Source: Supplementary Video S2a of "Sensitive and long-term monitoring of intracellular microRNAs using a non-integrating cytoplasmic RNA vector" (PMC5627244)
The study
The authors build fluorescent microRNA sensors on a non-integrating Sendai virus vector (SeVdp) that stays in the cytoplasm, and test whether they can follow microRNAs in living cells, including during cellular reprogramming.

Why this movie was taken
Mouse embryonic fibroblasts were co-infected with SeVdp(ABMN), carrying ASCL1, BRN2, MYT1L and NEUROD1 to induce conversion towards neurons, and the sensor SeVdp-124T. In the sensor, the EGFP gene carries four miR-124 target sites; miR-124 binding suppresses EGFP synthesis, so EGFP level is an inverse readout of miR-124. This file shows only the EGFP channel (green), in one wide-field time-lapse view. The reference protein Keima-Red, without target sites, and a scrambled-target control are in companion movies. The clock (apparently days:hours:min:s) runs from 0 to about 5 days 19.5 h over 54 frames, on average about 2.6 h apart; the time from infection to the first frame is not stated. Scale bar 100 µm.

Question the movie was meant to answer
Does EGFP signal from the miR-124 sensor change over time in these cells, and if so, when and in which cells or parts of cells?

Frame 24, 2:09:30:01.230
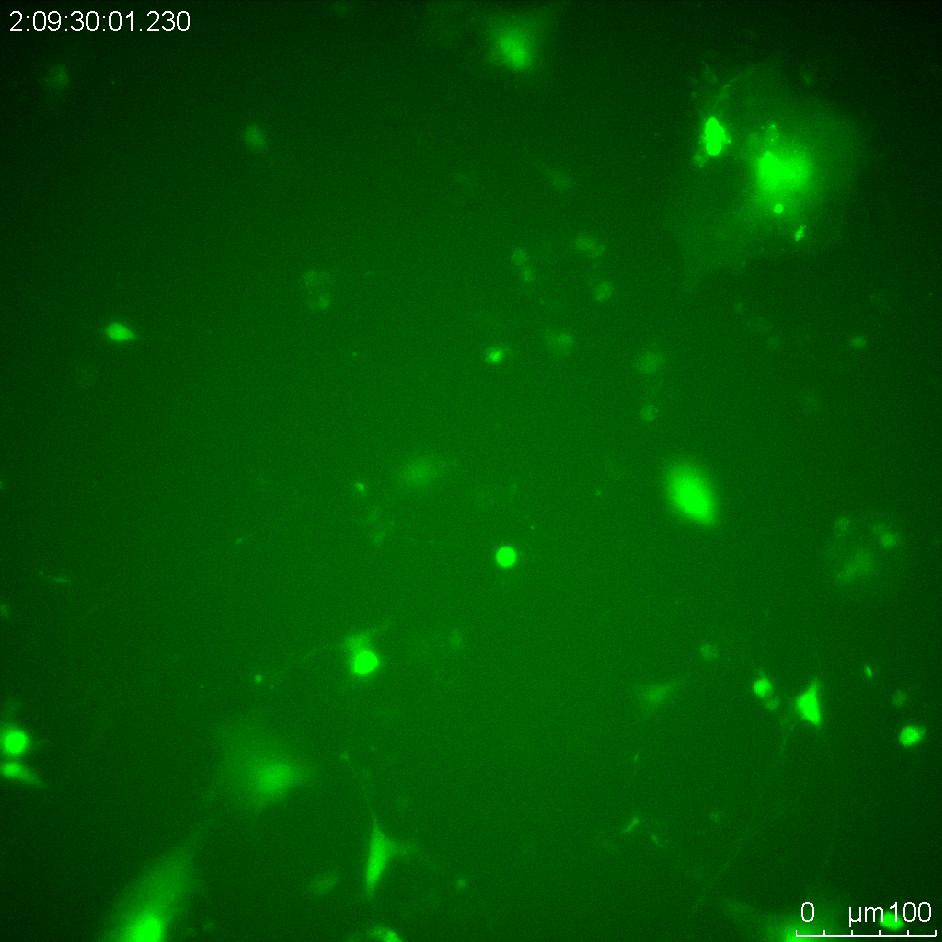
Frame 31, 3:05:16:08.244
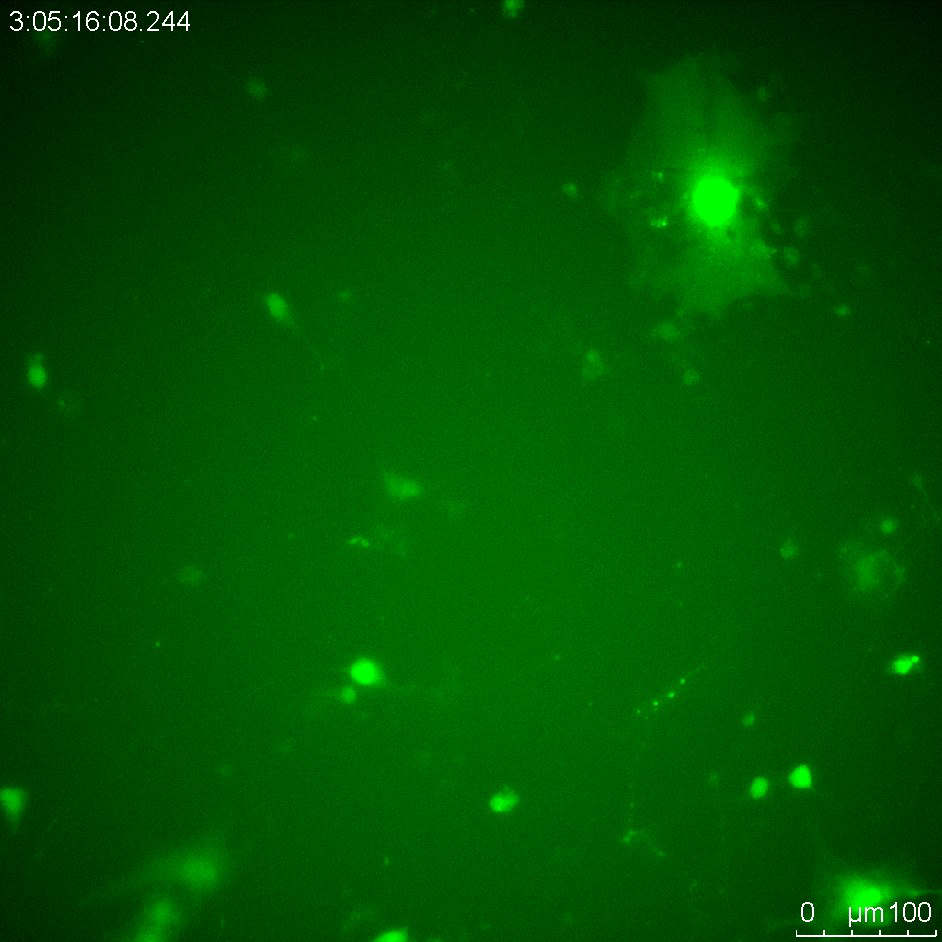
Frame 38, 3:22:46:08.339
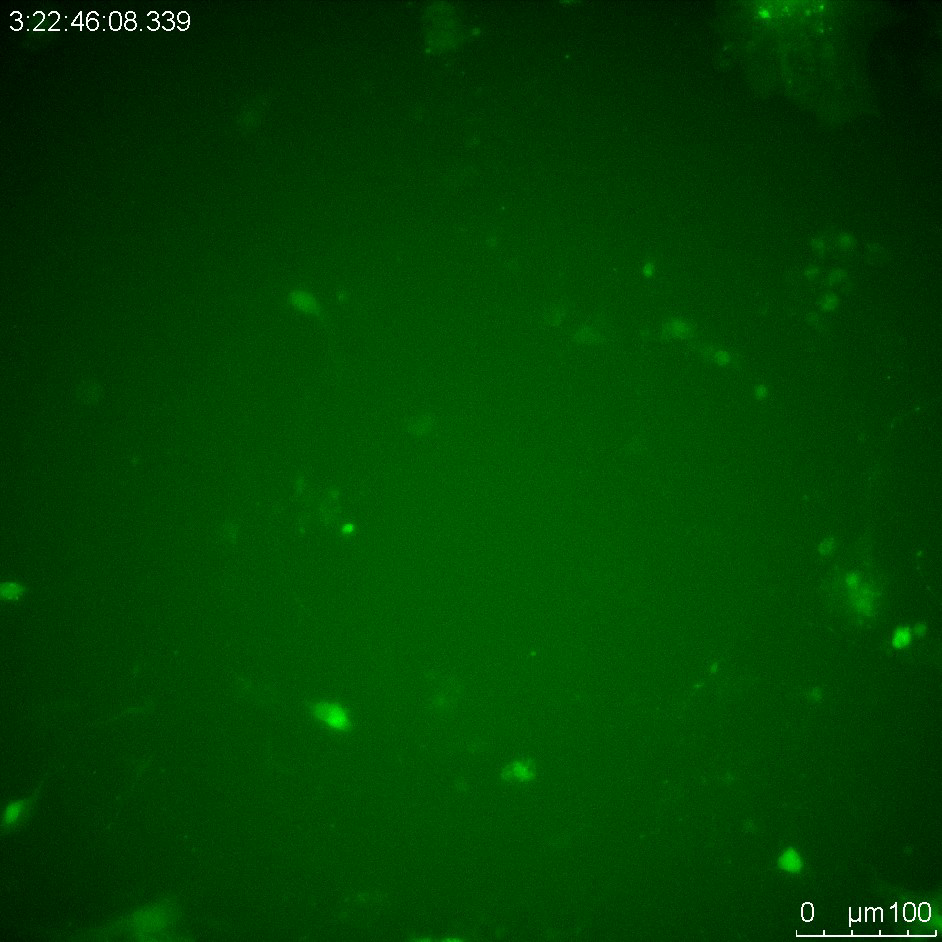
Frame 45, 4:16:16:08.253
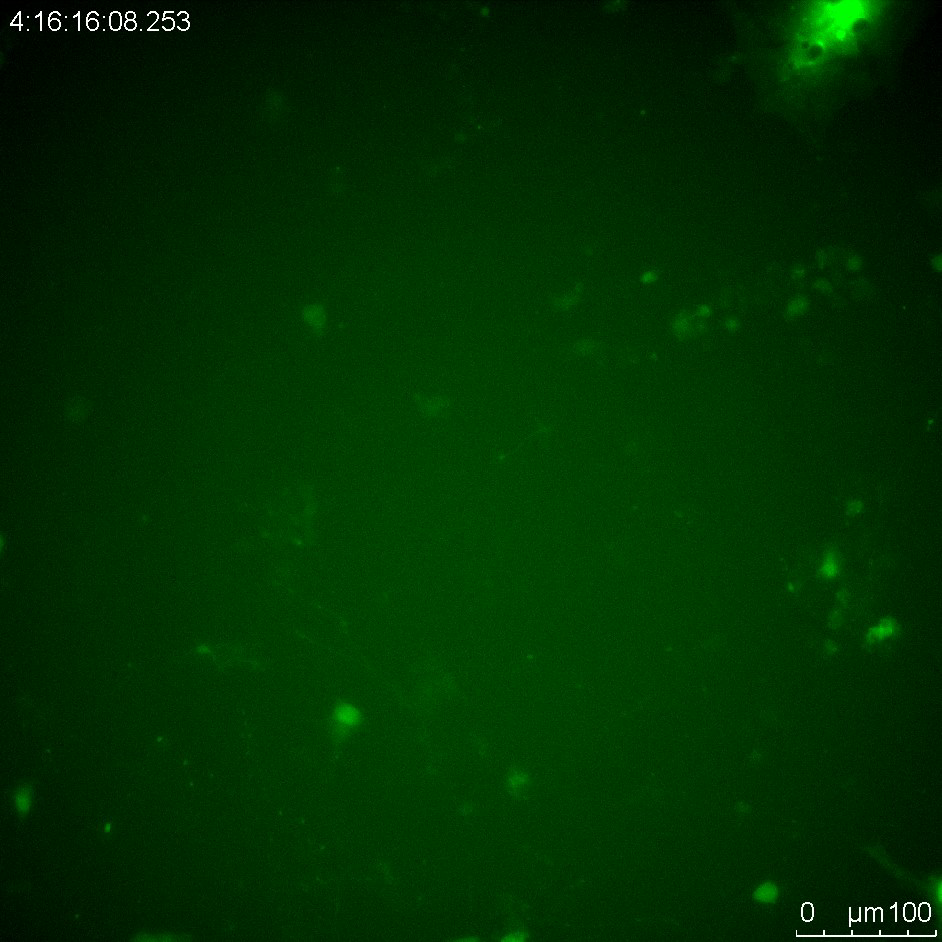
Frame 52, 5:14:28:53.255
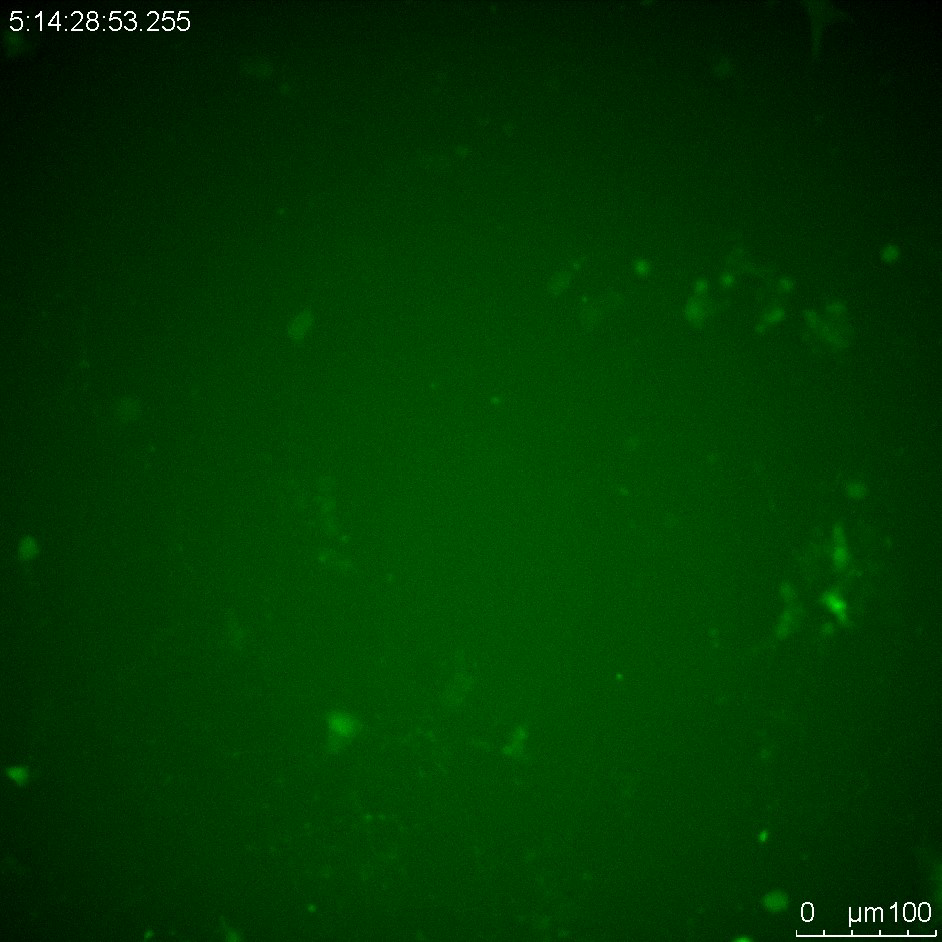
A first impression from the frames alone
EGFP-poor processes next to EGFP-rich bodies: a mixture of silenced and unsilenced cells, or true soma-neurite separation?. In the sheets, bright bodies persist while almost no processes stand out. The notes measured EGFP/Keima-Red on processes at about 0.1 from 70 h, against about 0.3-0.5 in the scrambled control. The notes word this as processes losing EGFP before bodies. Established knowledge: soluble EGFP normally diffuses through connected cytoplasm, so over tens of hours one cell should have similar EGFP/Keima ratios in soma and neurite. Inference: the EGFP-poor network may belong to already silenced neurons whose small dim bodies are overlooked, while the bright bodies are other, unconverted cells. If a single cell really shows a lower ratio in its neurite than in its soma, something more unusual is happening, such as restricted exchange, different transport of the two proteins or local translation control. The two readings imply very different timing for miR-124.

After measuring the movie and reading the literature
Neurites and cell bodies mostly fade together
In the green-only film the thin neurites seem to lose the miR-124 sensor while cell bodies keep it, but measured against the red reference protein most bodies and the processes touching them have similar levels, and late bodies look brighter mainly because they are thicker.

Do converting neurons lose the miR-124 sensor's EGFP in their neurites while keeping it in the cell body, or do bright bodies and dark neurites belong to different cells? The deciding experiments (photobleaching, in situ hybridisation, full tracing in raw images) cannot be run here, and one test went partly against my reading.

The dim processes are real. In Keima-Red a network of thin processes grows that is almost invisible in green. Its EGFP/Keima ratio falls from 0.38 to 0.10 in the one 124T field, and stays at 0.34 or above in the one scrambled field.

The bright late bodies are largely an illusion. Body ratios, from unsaturated pixels, also fall to 0.10, and detections above 0.3 from 83% to 2%; scrambled bodies end at 0.40. At frame 40 the ratio is 0.14 at every Keima brightness, which means 2 grey levels of EGFP in a faint process but 18 in a thick body.

Comparing each body with a process touching it, the two lie within 0.1 in 44 of 65, 35 of 45, 58 of 83 and 99 of 112 body tracks across four successive periods; the last count is lenient because the ratios are then about 0.1. Touching pairs agree better than shuffled pairs.

Against this, at frames 30-39 processes are slightly poorer than bodies (-0.024, 83 tracks; -0.034, 23 unsaturated tracks), not so in scrambled, and 5 of 16 EGFP-rich bodies touch a process below 0.15, versus 0 of 56 in scrambled. Chance contact with a silenced network would predict more rich-poor pairs than seen (13.2 against 8), and most of the lowest pairs I viewed were debris, cell edges or crossing processes. One bipolar cell (0.33 v 0.15) remains unexplained. A traced neuron was roughly equal at frames 16-20 but about a third lower in its process at 21-22, next to clipped pixels. Some scrambled cells vary as much.

So the first reader's mixed-cell idea is partly right for about frames 24-39, when 17-26% of body detections (frames 24-34) remain rich. It does not describe the end, where 2 of 112 tracks exceed 0.3. Compartment-specific loss is not shown and not fully excluded.

Seen: ratios in two fields. Inferred: that touching objects are one cell, and that miR-124 is the cause; the arms differ already at frame 1. Debris that keeps Keima may lower body ratios in both arms.

The paper already reports EGFP loss in neurites, and its day-8 figure shows dim bodies too. What is added is a ratio check, not new biology.

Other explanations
True compartment loss in some cells, about 10%. For: the f30-39 deficit, absent in scrambled; 5 of 16 rich bodies with a poor process; one bipolar cell at f33 (x 51, y 426) with body 0.33 and attached-looking process 0.15 (0.31 v 0.24 one frame earlier), and a line reaching the rich body at f37 (0.38 v 0.05). Following that rich body, outer material reads 0.02-0.2 at many later frames against 0.2-0.4 inside, although at f20 its process (0.44) matched it (0.38-0.57). Against: poor partners are no more frequent than chance contact predicts; most of the 18 lowest pairs viewed were debris, the edge of a giant spread cell, the scale bar, or crossing processes (visual judgement); no deficit at f40-54 in unsaturated bodies (-0.004 [-0.015, 0.005], 50 tracks). The deficit is about 0.03 and would not survive correction for eight 124T comparisons (0.008 x 8 = 0.06).

Mostly mixed cells, about 15% overall: good for f24-39 where rich bodies exist beside poor processes; poor for f40-54, where only 2 of 112 body tracks with a process exceed 0.3.

KR saturation: inflates body ratios, contributes, but agreement holds without saturated bodies.

KR-positive, EGFP-poor debris: 41% of scrambled detections are below 0.3 at the end. Keima resists acid and proteolysis and GFP dims in acid. This can lower body medians, so population equality alone is weak.

Exposure or bleaching drift: background falls in both arms; process ratio stays 0.34 or more in scrambled, so it does not explain the arm difference.

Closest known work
Nearest: PMC5627244 (source, opened). Same: EGFP loss in neurites with 124T, not scrT; Fig. 2d already shows dim bodies. Left as new: only the ratio measurement that late bodies are as low as processes, a reanalysis, not new biology.
PMC10619730 (opened at passages): dual-colour miR-124 reporters, ratio readout, very sensitive to moderate miR-124 with perfect sites. Same ratio logic; H2B (nuclear) reporter, so no soma-neurite comparison.
PMC6134038 (opened at passages): miR-124, Dicer and Ago2 in motor neuron axons, which makes local silencing plausible; no reporter ratio of soma against axon in the passages read.
PMC7279612 (opened at passages): Keima acid and protease resistance; bears on debris only.
PMC5465499, PMC11446172 (search results only): dendritic miRNA repression and neurite RNA background.

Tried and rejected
Channel misregistration: shift 0-0.1 px. Process signal as noise: slope and ratio of means agree; but the shifted-mask null at f40 gave 1.4 grey levels against 2.0 (KR 10-20) and 3.8 (KR 20-40), so the faintest late ratios are near the floor. Frame-level pairs: replaced by body tracks because frames repeat cells; track linking is automatic and may split a cell. Using one rich body f20-f54 as proof either way: from about f28 crossing processes and debris merge with it. Scrambled traced cells are not uniform either: f28 0.37-0.71 near the soma to 0.26-0.33 far, f32 0.66-0.88 to 0.21, f16 0.42-0.93, and early scrambled processes exceed bodies (+0.089 [0.037, 0.207], 51 tracks), so the ratio method has cell-level errors of this size.

